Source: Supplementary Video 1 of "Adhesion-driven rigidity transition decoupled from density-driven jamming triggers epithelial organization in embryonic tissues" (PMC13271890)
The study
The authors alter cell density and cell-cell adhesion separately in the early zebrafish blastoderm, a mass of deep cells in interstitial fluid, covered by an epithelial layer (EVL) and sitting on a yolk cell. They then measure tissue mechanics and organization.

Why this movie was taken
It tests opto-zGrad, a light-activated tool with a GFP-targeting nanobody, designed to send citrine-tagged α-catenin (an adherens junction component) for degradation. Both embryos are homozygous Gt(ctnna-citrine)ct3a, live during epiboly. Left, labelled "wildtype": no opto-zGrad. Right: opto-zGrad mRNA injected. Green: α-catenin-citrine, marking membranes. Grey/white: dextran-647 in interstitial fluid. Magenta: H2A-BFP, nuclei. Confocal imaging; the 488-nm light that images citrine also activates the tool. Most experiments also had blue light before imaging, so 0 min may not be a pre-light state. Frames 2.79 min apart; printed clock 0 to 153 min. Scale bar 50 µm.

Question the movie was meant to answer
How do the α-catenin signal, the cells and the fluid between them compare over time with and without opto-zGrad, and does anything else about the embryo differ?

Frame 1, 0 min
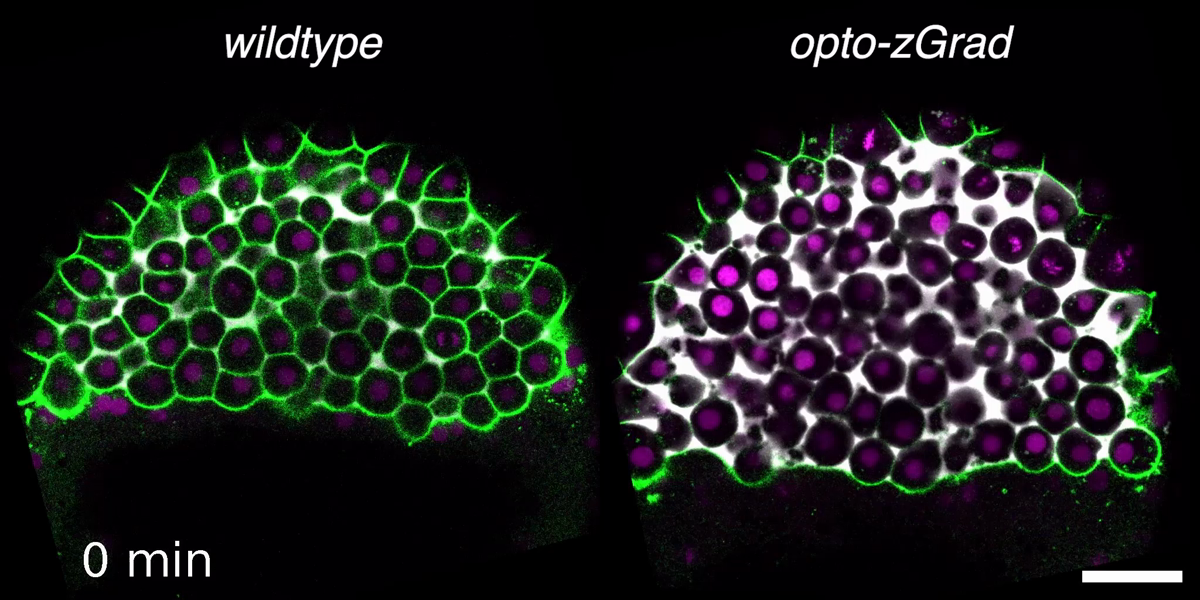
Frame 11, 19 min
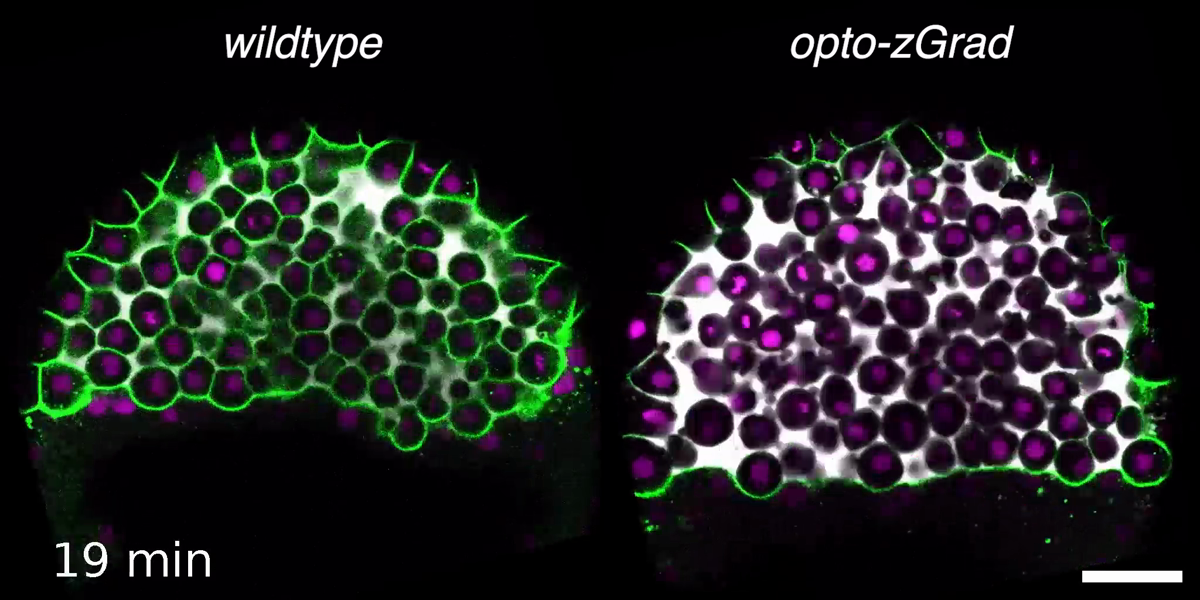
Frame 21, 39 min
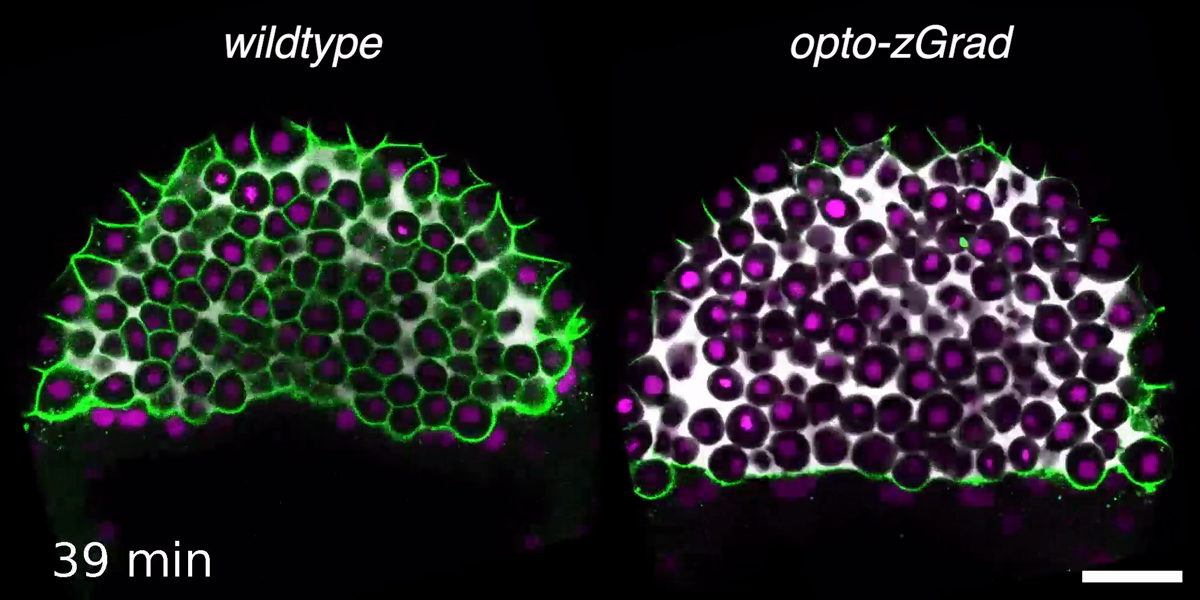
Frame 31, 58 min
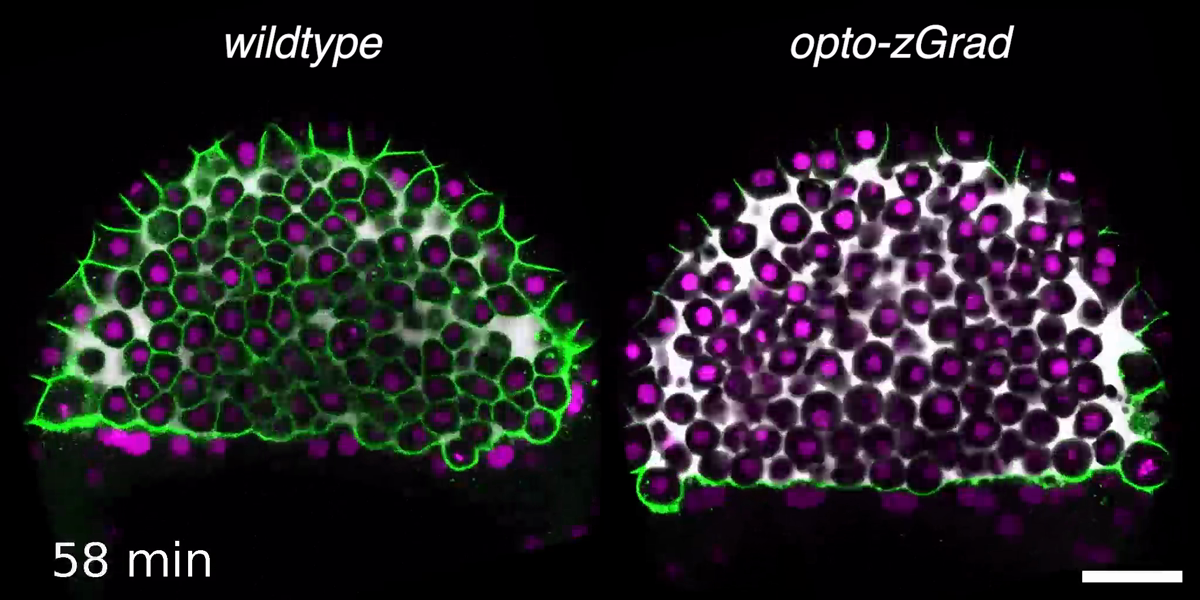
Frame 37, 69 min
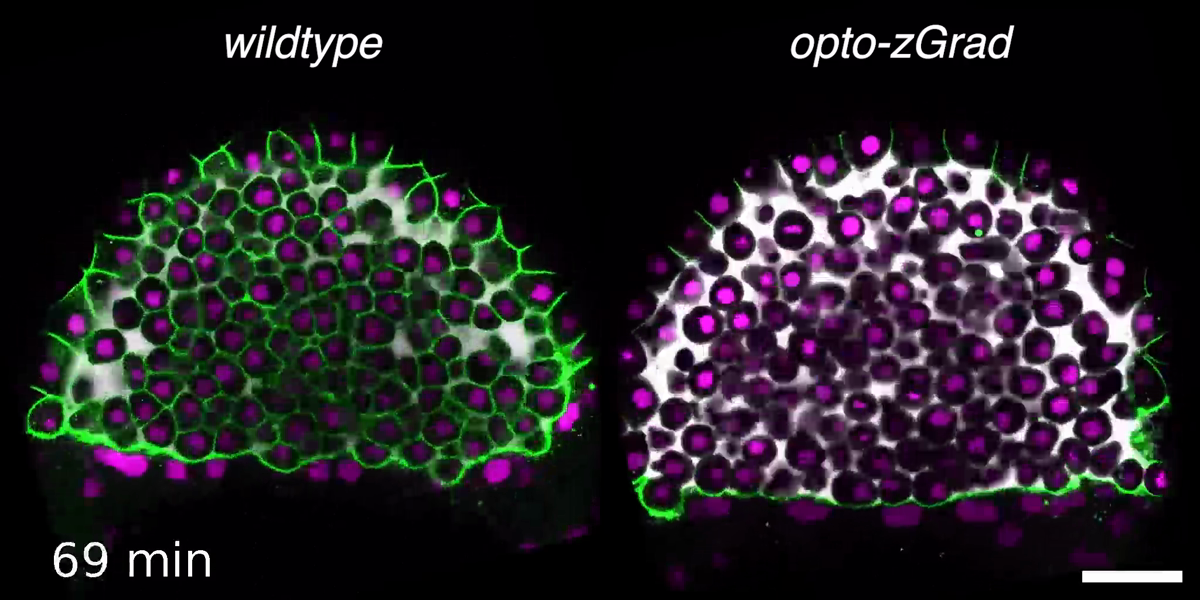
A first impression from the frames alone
The yolk-cell surface holds α-catenin even where no depleted neighbour appears able to bind it. In wildtype, deep-cell surfaces facing fluid carry little citrine, so α-catenin seems to need a bonded neighbour. Yet the opto-zGrad yolk interface remains a citrine line beneath rounded, depleted cells and fluid, and the wildtype yolk surface stays bright beside the dextran spaces late in the movie. The yolk cell may have a contact-independent cortical pool, for example tied to its actin cortex. Slow turnover or poor delivery of the tool to the yolk cell explains survival of the protein, but not why it is concentrated at a largely free surface.

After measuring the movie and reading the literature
Yolk surface keeps α-catenin where cells seem absent
In two of three measured zebrafish embryos the yolk cell's upper surface shows a line of the adhesion protein α-catenin of similar brightness where it faces fluid and where cells press on it, but the third has a fluid-facing stretch that is nearly dark, so whether the yolk holds the protein without contact is unproven.

What the claim needs first: a z-stack with a membrane marker to exclude contacts above and below the plane, and FRAP or co-staining to say what holds the protein. Neither can be run on these files, and one available test, repetition in another embryo, came out mixed.

In the early zebrafish embryo deep cells rest on a yolk cell whose upper surface they touch in places; elsewhere it faces fluid. α-Catenin links cadherins to actin, so it should gather at contacts. The first reader saw a citrine line along the yolk in both embryos and proposed a contact-independent pool.

The line is there in 2 of 2 embryos of this movie. With grey dextran subtracted, free stretches are on average about as bright as those under cells: ratios 1.04 by peak and 1.08 integrated in wildtype, 0.92 and 1.06 in opto-zGrad. Frame by frame it is less even: free exceeds contact by peak in 44 of 67 wildtype but only 26 of 79 opto-zGrad frames, and early opto-zGrad free stretches are plainly dimmer (78 versus 110). Signal changes little with distance from the nearest in-plane cell, in gaps up to 37.6 µm, but in opto-zGrad it drifts from 87 to 65 as a position stays free. Opto-zGrad deep-cell edges show none on this display, so fluid edges do not generate green by themselves.

Free deep-cell surfaces in wildtype are reduced, not empty: 0.57-0.70 of contact ridges here, about 0.63 in the paper. The contrast with the yolk is therefore one of degree.

In Supplementary Video 4, a third embryo has one bright fluid-facing yolk stretch (98-104, unsaturated, frame 8) and a nearby one close to background (49-60 in five of five frames measured; cytoplasm 32-44). A uniform pool is excluded there. A regional pool, leftovers from earlier contact, or hidden contact all fit.

Survival under the tool is a separate question. Injected histone marker is dimmer in yolk than deep nuclei in opto-zGrad and brighter in wildtype, which suggests poor delivery to the yolk cell, from one embryo each and by proxy.

The opened parts of the paper do not report the yolk surface; Extended Data Fig. 3 and Table 1 remained unopened. Unbonded cadherin is known in Xenopus; what may be new is the site. Seen: citrine at the yolk edge with no in-plane neighbour. Untested: contact independence, the binding partner and the cause.

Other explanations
1. Contact-dependent recruitment plus slow loss, about 25%. For: fall from 87 to 65 with time free in opto-zGrad; patchy third embryo. Against: no steady fall in wildtype, signal nearly flat with distance from cells. 2. Contact or tilted yolk surface out of the plane, about 25%. For: slices 4 µm apart, one shown; late wildtype band is thick under fluid. Against: stretches up to 37.6 µm, and opto-zGrad cells with no detectable citrine; but depleted cells could still hold unlabelled cadherin partners that recruit yolk α-catenin. Not excluded. 3. Artefact (autofluorescence, colour bleed, dextran edge), about 5%. Against: no green at opto-zGrad deep-cell/fluid edges, nearly none at part of the Video 4 yolk edge. 4. Membrane folding raising apparent density: untestable without a membrane marker; may add to any of these. Poor delivery explains survival only and fits all of them.

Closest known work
Nearest opened: PMC7567069 (passages): non-junctional Cadherin3 acts without contact in Xenopus mesendoderm, citing non-junctional E-cadherin clusters. Same: adhesion proteins on unbonded surface. Left as new: α-catenin on the fluid-facing zebrafish yolk surface. PMC6384026 (passages): parent tool zGrad degrades Ctnna-citrine in this gene-trap line, including by mRNA injection; the returned passages do not describe the yolk surface. PMC3374811 (passages): α-catenin supports C-cadherin staining on Xenopus blastocoelic surfaces of animal caps; blastomeres, not yolk. PMC5364273 (passages): actomyosin measured at the zebrafish blastoderm-yolk interface; no α-catenin there in those passages. PMC3008747 (passages): E-cadherin in EVL/deep-cell adhesion. Search entries only, not opened: PMC12132318, PMC12912265, PMC8585776. Eight searches returned no entry reporting this; closed-access immunostaining papers could.

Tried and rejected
Dextran-edge artefact: not supported. Repeated frames: only frame 2 equals frame 1. Saturation as cause of the dim Video 4 stretch: saturated fraction 0 there, though bright dextran still reduces G minus R contrast. Steep decay from the nearest cell: not found, mild fall in opto-zGrad. 'Little citrine' on free deep-cell surfaces: not supported. Opto-zGrad contact ridges could not be scored, as the picker selected nuclei (-24 to -32), so there is no positive control for deep-cell contacts within that embryo; the yolk line and wildtype serve instead. My first draft said the yolk line is several times brighter than free deep-cell edges; withdrawn, as the two used different statistics.

